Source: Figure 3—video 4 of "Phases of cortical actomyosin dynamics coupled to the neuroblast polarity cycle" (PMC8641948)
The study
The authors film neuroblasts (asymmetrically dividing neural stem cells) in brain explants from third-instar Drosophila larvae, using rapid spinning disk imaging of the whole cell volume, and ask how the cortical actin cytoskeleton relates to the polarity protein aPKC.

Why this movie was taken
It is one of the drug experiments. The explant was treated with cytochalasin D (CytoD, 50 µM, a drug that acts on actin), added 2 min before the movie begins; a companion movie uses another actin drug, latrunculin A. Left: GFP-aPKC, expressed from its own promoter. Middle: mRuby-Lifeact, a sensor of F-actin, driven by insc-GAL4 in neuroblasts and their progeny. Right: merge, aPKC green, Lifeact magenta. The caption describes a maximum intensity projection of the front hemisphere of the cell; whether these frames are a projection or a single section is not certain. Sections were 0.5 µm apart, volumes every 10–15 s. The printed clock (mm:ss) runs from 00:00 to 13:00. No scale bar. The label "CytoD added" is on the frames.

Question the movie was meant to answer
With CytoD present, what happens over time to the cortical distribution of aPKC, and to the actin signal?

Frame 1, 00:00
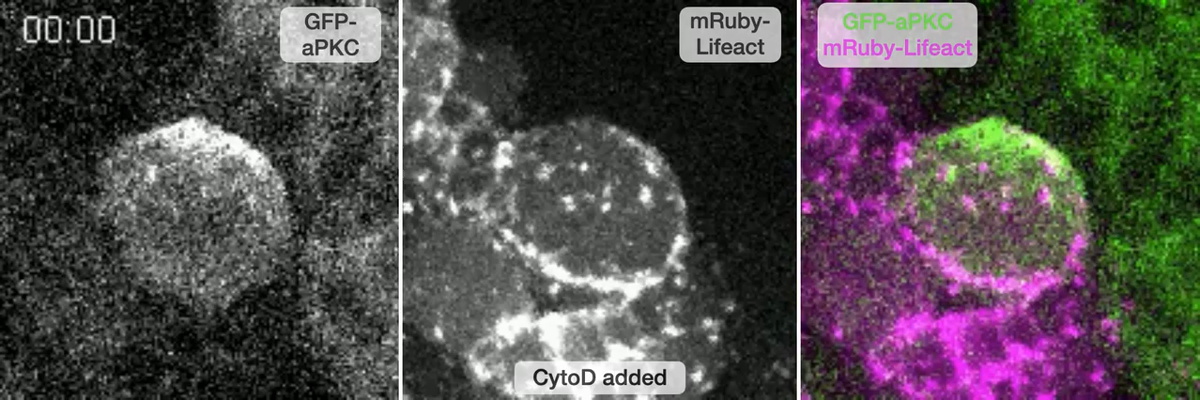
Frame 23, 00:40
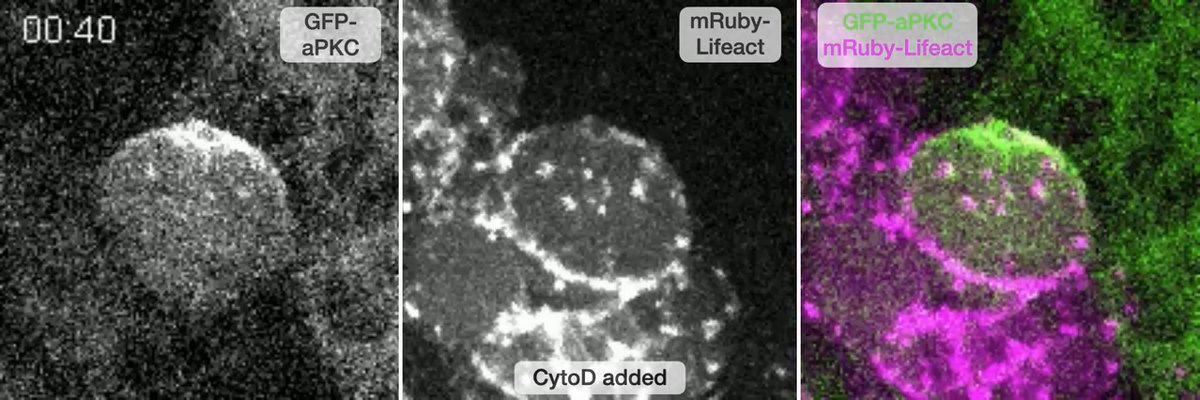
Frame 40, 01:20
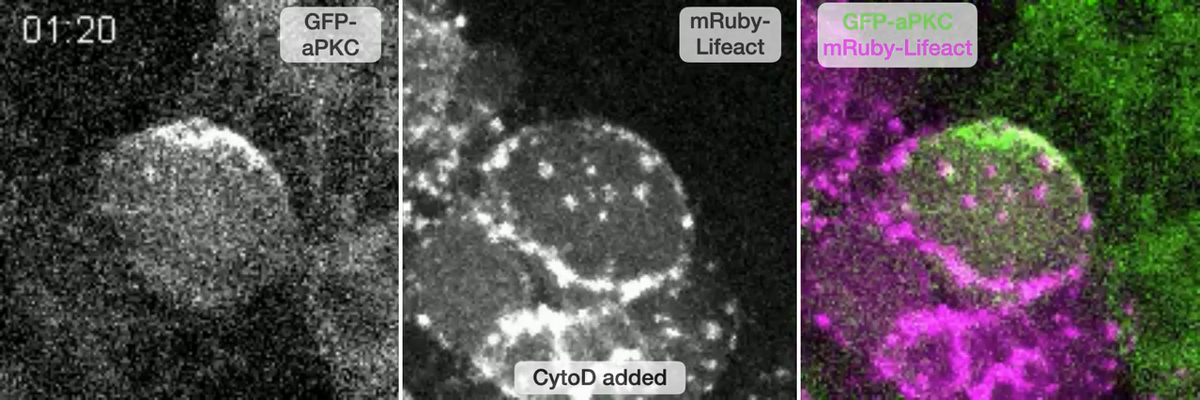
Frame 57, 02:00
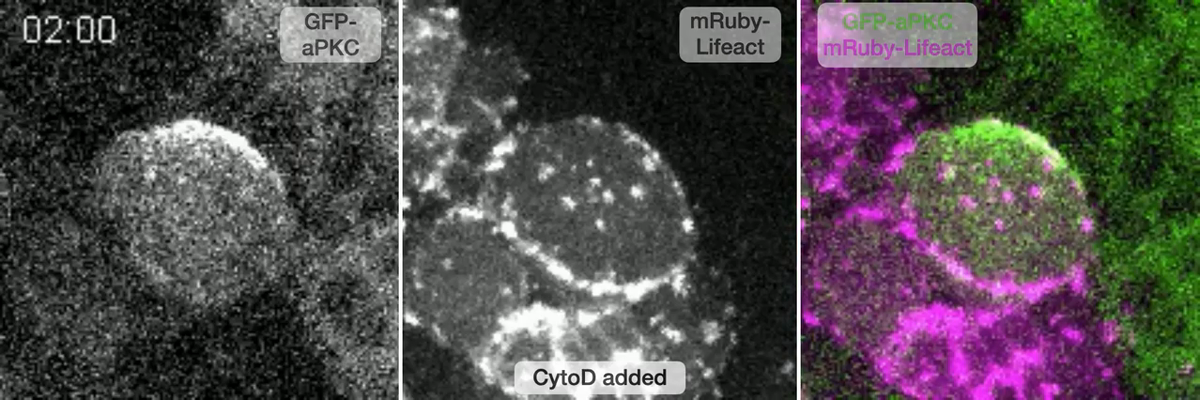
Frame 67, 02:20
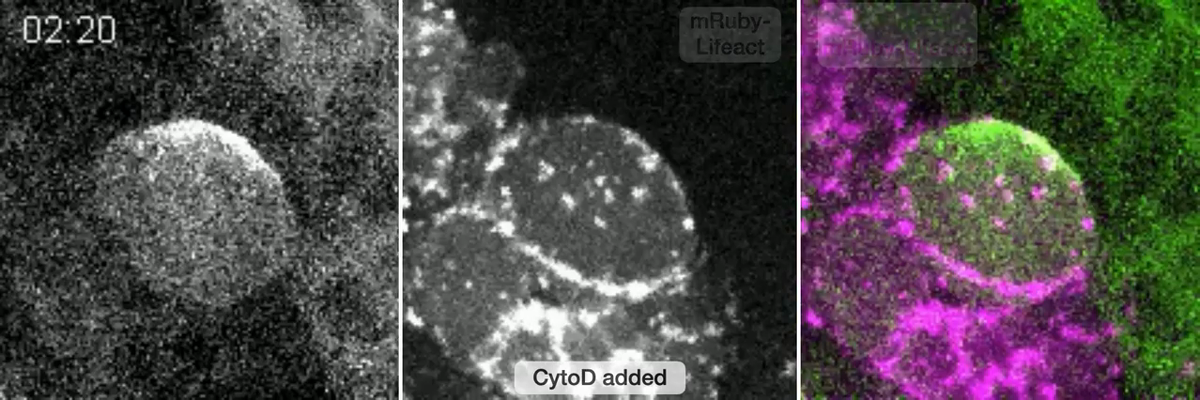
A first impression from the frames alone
APKC cap outlasts visible loss of the F-actin beneath it, with cortical compartments decaying in sequence. Frames: the basal and lateral F-actin rim beads and dims between about 04:50 and 06:10. The large-neighbour contact breaks up near 07:00. Rim F-actin under the cap thins only after about 08:00, yet the aPKC crescent is still apical at 13:00 with no basal build-up. Known: CytoD caps barbed ends, and aPKC spreads basally when latrunculin removes F-actin more completely. Inference: a sparse residual actin layer or slow membrane unbinding keeps the cap, and apical actin turns over more slowly or is better protected. Retention and transport may therefore have different actin requirements.

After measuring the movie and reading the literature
APKC cap stays while actin beneath partly fades
In one fly neural stem cell treated with cytochalasin D, actin at the bottom dims first and actin at the top partly fades a few minutes later while the polarity protein aPKC stays at the top; four other treated cells also kept aPKC there, but none showed that order of actin loss.

The claim has two parts: the aPKC cap outlasts the actin beneath it, and cortical regions lose actin in sequence.

The cap does persist. aPKC is still apical at 13 minutes in this cell and in 4 of 4 other CytoD cells, though weaker in CytoD3. It does not build up basally here, but it shifts or spreads to the right side (97 to 122). The same measure found basal build-up in 2 of 3 measurable latrunculin cells.

Actin under the cap thins only in part. The apical Lifeact rim rises from 31 to 52, then falls to 6, with a half-drop at 09:30; bleaching of about 20% cannot account for this. Yet the arcs at 235-265 degrees had almost no visible rim at the start, so their fall undoes a gain; 280-310 degrees loses about half, and 325 degrees gains. In a lower-resolution copy only half of the peak is lost. 'Outlasts loss of F-actin' is therefore too broad.

The sequence is seen in one cell. The free basal rim halves near 05:40 but is not lost. The neighbour contact fades without breaking and the right side does not decay. None of 4 other cells loses basal actin first; 2 of 4 clearly lose apical actin late.

Matching images shows the clock is time after nuclear envelope breakdown. One untreated cell also gains apical actin and loses it at about eight minutes, with basal actin lowest early, and staggered clearing in normal anaphase is published. I favour drug erosion plus weakened mitotic redistribution, at only about 35%: the full pattern recurs in 1 of 4 cells, no anaphase shape change is seen, and cell rotation in the projection is a serious rival. Slower turnover or protection of apical actin is not supported, since apical actin ends lowest. Residual actin holding the cap is possible but untested.

Vehicle cells, full volumes, a DNA marker and FRAP are absent from these files, so no cause is shown.

The source paper already reports and plots cap retention in CytoD, showing this very cell in Figure 3C, and suggests that intact actin slows diffusion. It does not measure actin by region. Earlier work found aPKC patches outlasting F-actin in latrunculin and caps failing to disperse. What is left is a small qualification: late in this cell the apical actin is visibly thinned rather than fully intact.

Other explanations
1. Rotation, drift or focus change of the cell in the projection, plus drug erosion (about 30%). For: aPKC and Lifeact both increase at 325 deg while both decrease at 235-265 deg; outline area varies by about 6%. Against: at 280-310 deg aPKC is steady while Lifeact halves.
2. Compartment-specific drug sensitivity with slower or protected apical actin (first reader; about 10%). For: basal half-drop precedes apical by about 4 min. Against: apical ends lowest, basal keeps over half; 0 of 4 other cells show the order.
3. Plain drug erosion, varying from cell to cell, without mitotic timing (about 20%). For: the cells differ widely. Against: Lifeact rises in some arcs.
4. Bleaching or scaling alone (under 5%). Against: cytoplasm loses 20%, the apical excess far more.
Contributing: the late basal rebound may be neighbouring progeny actin, since the outline touches it.
For retention (not exclusive): residual actin (beads remain at 280-340 deg, under the brightest cap), but aPKC is also bright at 250-265 deg when Lifeact there is near background, both at the start and the end. Membrane domains are a published alternative.

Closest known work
Nearest: PMC8641948 (source, opened): same cell, cap retention in CytoD reported and plotted. Left as new: only the regional Lifeact time course of this cell.
PMC6524966 (Oon & Prehoda 2019, opened by passages): LatA at metaphase gives limited cap break-up, most patches stay apical then dissipate, anaphase shape change fails. Same: failed cap dispersal when actin is disrupted. Differs: LatA, no regional actin timing.
PMC8174105 (LaFoya & Prehoda 2021, opened by passages): aPKC on membrane domains persists (38.7 min) in LatA, while diffuse aPKC goes in 24.9 min. Same: aPKC outlasting F-actin. Differs: LatA, patches.
PMC5680339 (2017, opened by passages): untreated neuroblasts clear apical myosin at anaphase onset, enrich lateral actomyosin, then clear basal. Supports normal staggered compartments; no drug cap test.
PMC5783611 (Hannaford 2018, opened by passages): LatA and Miranda, with Baz/aPKC kymographs.
PMC10331462 (2023, opened by passages): Arp2/3 inhibition delays apical myosin clearance (abstract).

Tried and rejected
First rim measure used an interior maximum contaminated by medial actin puncta, giving negative early apical values; replaced by a median baseline. One contour script failed, rerun in a check. LatA contours failed for LatA1-1 and partly LatA3-1. LatA Lifeact values include neighbour actin and were not used. As a control for basal aPKC build-up, raw basal aPKC rose in LatA2-1 (78 to 102, late 94) and LatA2-3 (96 to 117, late 103) but not in LatA2-2 (62 to 51, although lateral rose 81 to 95): 2 of 3. Counting video 5 CytoD4 or Larva 6 as replicates was rejected: same cell. The search for early CytoD/Inscuteable work found nothing relevant. My earlier estimate of 55% for the mitotic reading was lowered because only 1 of 4 other cells shows the whole pattern.

